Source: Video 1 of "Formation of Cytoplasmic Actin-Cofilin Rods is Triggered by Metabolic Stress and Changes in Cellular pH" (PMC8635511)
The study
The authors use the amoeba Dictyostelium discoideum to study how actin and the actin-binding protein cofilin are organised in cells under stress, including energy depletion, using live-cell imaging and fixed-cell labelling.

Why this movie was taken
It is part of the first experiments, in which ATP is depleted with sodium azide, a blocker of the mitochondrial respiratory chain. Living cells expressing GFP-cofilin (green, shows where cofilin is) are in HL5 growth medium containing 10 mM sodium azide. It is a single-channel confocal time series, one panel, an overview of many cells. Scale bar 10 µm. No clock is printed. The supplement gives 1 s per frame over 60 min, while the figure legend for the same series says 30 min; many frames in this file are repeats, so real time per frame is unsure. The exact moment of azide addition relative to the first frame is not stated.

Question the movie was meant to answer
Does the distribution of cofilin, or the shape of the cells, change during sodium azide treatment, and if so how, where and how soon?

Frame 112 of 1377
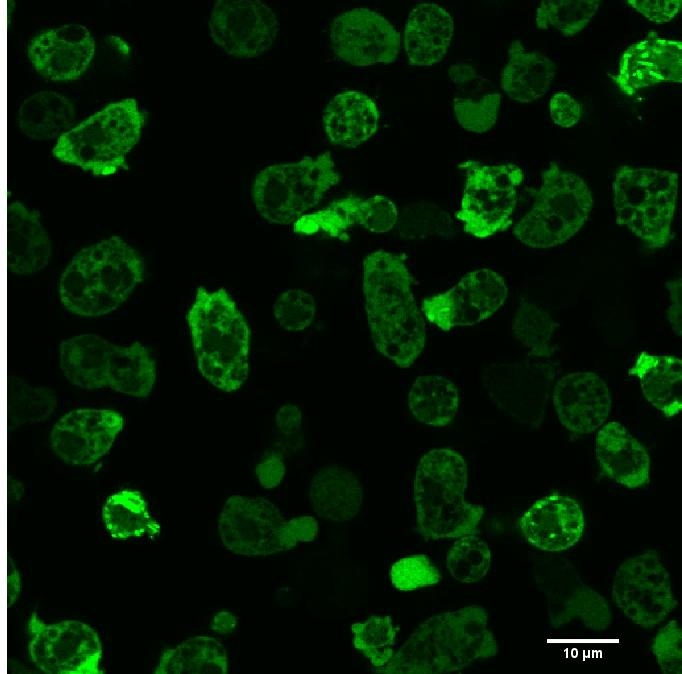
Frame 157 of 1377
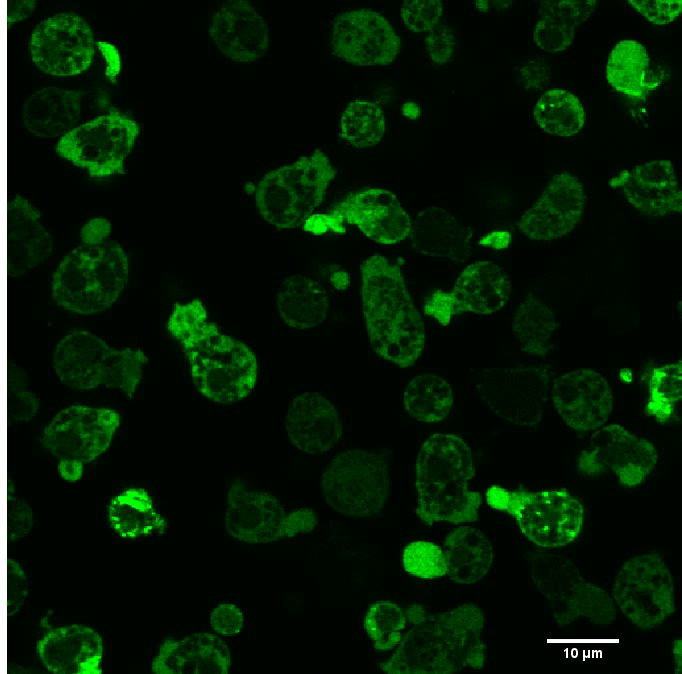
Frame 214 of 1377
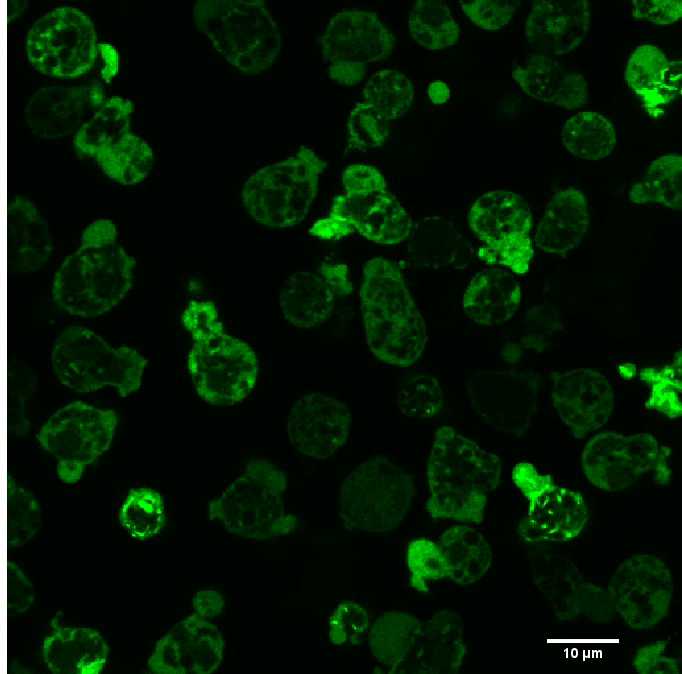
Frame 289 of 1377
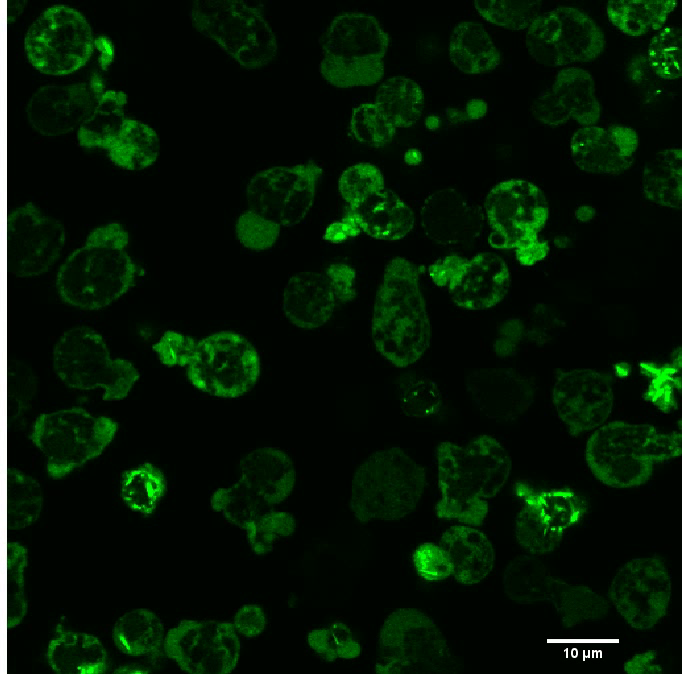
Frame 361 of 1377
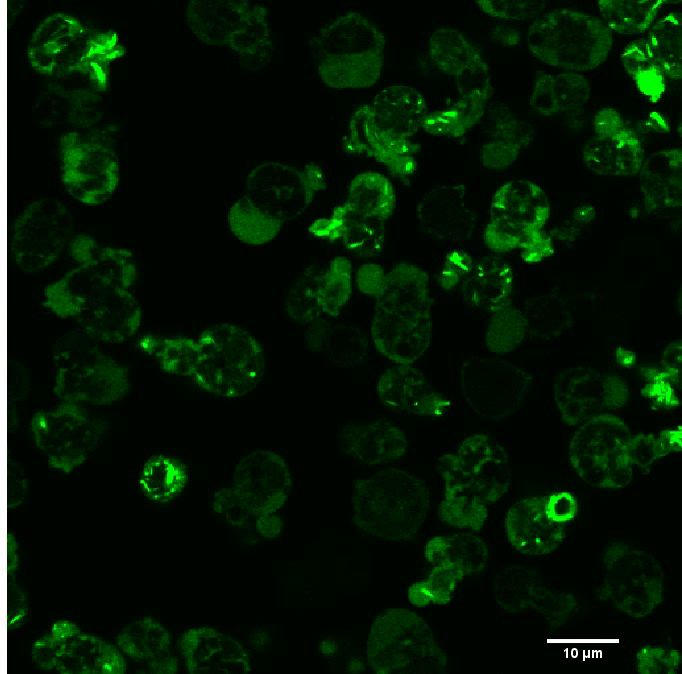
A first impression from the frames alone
Stalled cofilin-rich fronts stay in place and become the densest rod clusters. In the central bright cell, a ragged cofilin-rich patch is present by frame 112. It keeps the same place on the cell through frames 157-361, sharpens into a dense bundle cluster by about frame 511, and is still the brightest cluster at frame 1375. The horned right-edge cell becomes a star of bars by frames 214-289, and the upper-left cap becomes branching bars by frames 315-361. Fronts and cups are rich in filamentous actin (established knowledge). My inference is that rods may form partly by cofilin taking over filaments left in failing fronts, so the last protrusion sets the later rod map. Rods also appear along the cortex and in bodies, so this cannot be the only route.

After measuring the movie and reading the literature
Bright protrusions persist; link to rods unproven
In energy-starved amoebae, six of seven ragged bright protrusions filled with cofilin bars while staying attached, but six of the seven cell bodies beside them also held bars, so the movie does not show that stalled moving fronts seed the bars.

The test that would decide this cannot be run here: there is no live actin marker, and bars were not compared with randomly rotated maps because the cells turn and deform. That lobes are stalled actin fronts, and that bars form from their filaments, is therefore untested.

What is seen: azide-treated cells keep ragged, cofilin-bright lobes. The central lobe is followed from about frame 91-100 to the end, and its texture changes from smooth to barred, with bars mainly appearing around frames 320-380. Among seven hand-picked ragged lobes, 6/7 held bars at frame 433 and 7/7 at 700. Yet the bodies of the same cells held bars in 6/7 at both times. Lobes beat bodies in only 3/7 and 4/7, and this count moves from 2/7 to 6/7 with detector settings. The central patch is 2nd or 3rd brightest in the field, not first. The lobe/body intensity ratio fell in 6/7 ragged lobes between 289 and 700. So 'the densest rod clusters' fails as a general statement.

All 11 lobes measured at frame 289, smooth blebs included, were already 1.75-3.5 times brighter than their bodies. Smooth blebs later hold bars too (4/6 above 3% at 700; single large bars in cells 15 and 17). A simple reading is that organelle-free lobes contain more cofilin (about 55%, inference). Three measurements oppose it: brightness does not significantly predict bars (rho 0.43, p=0.19, n=11), the central patch/body ratio rises over time, and cell 8 runs the other way.

Cell 8 has an old ragged lobe and a brighter, newer smooth bleb. The ragged lobe has bars by 361-394; the bleb has none at 433-472. An older actin network could explain this, but so could age: the bleb was younger when last seen clear than the lobe was at its first bars. It is one cell.

The paper's Fig 1A shows the central cell without comment on its lobe. In its three fixed cells with actin-dense lobes, the lobes persist and clear rods lie mostly elsewhere, against simple conversion. Drugs against actin assembly reduce rods, but this cannot separate filaments from monomers. Figs 2, 3 and 5 and the supplementary images were not viewed. Rods from cofilin-saturated filament fragments are already a published idea. What remains new is one within-cell timing difference, with an ordinary alternative.

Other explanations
Rival 1, cofilin takes over filaments of a failed front (about 20% as an important contributor; cause untested). For: at 433, 6/7 ragged but 1/6 smooth lobes have >3% bars, though ragged lobes were mostly on brighter cells. On cell 8, the old ragged lobe has bars by 361-394 while a brighter smooth bleb has none at 433-472. Against: in all 3 fixed cells with a compact actin- or phalloidin-dense lobe (Fig 1B, 1C coronin, 1C Aip1) the dense lobe persists after azide and the clear rods lie mostly elsewhere; in the Aip1 cell one bar sits in a thin bleb beside it. Ragged lobe 9 had 0.3% bars at 433 against 3.5% in its body.
Rival 2, lobe age (about 20%). Cell 8's ragged lobe was present by frame 100, so at least 261 frames old at its first bars (361); the smooth bleb appeared by about 250, so only about 222 frames old when last clearly bar-free (472). Age alone can therefore explain cell 8. Against: both were in azide equally long.
Rival 3, display, saturation or focus (about 5%): could hide early bars in the saturated patch; cannot create bars seen over hundreds of frames.

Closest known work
Nearest: PMC8635511 (opened; source), Fig 1A shows the same cell's lobe turning into a rod cluster, with no claim about fronts. PMC8534876 (passages opened): review stating that cofilin-saturated F-actin fragments can be cross-linked and bundled into rods; same idea of filaments as source, in neurons, no mapping to a last protrusion. PMC9068697 (passages opened): growth-cone filopodia switch between fascin-linked and cofilin-decorated filaments; local conversion in a protrusion, no energy loss, not rods. PMC3877059 (passages opened): overexpressed wild-type cofilin fusion gives spontaneous rods in neurons, an expression caveat. PMC5225641 (abstract opening only): nuclear rods and Aip1 in Dictyostelium. Not found or read: Jungbluth et al. 1994 on DNP and actin compartmentalization, cited by the source, which may already describe such lobes. Left as new: only the different bar timing in two lobes of one cell (n=1).

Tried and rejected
'Brightest cluster at the end': ranked 2nd-3rd. Ragged lobes denser in bars than bodies: 3/7 and 4/7 at the main setting, 2-6/7 over 18 settings. Lobe brightness predicting bars: rho 0.43, p=0.19. Earlier statement that the patch loses cofilin: withdrawn, since the whole field fades similarly. Earlier statement of a >=300-frame delay on cell 8: narrowed to about 110 frames (361 to 472), because the bleb leaves the plane at 520-640 and its identity at 700 is uncertain. Body bars preceding patch bars: not relied on, since body values before frame 300 include cytoplasm between vesicles. Detector check: it finds visible bars (lobe 8a, 0% at 289 to 12% at 433). Rotated-map test not run.

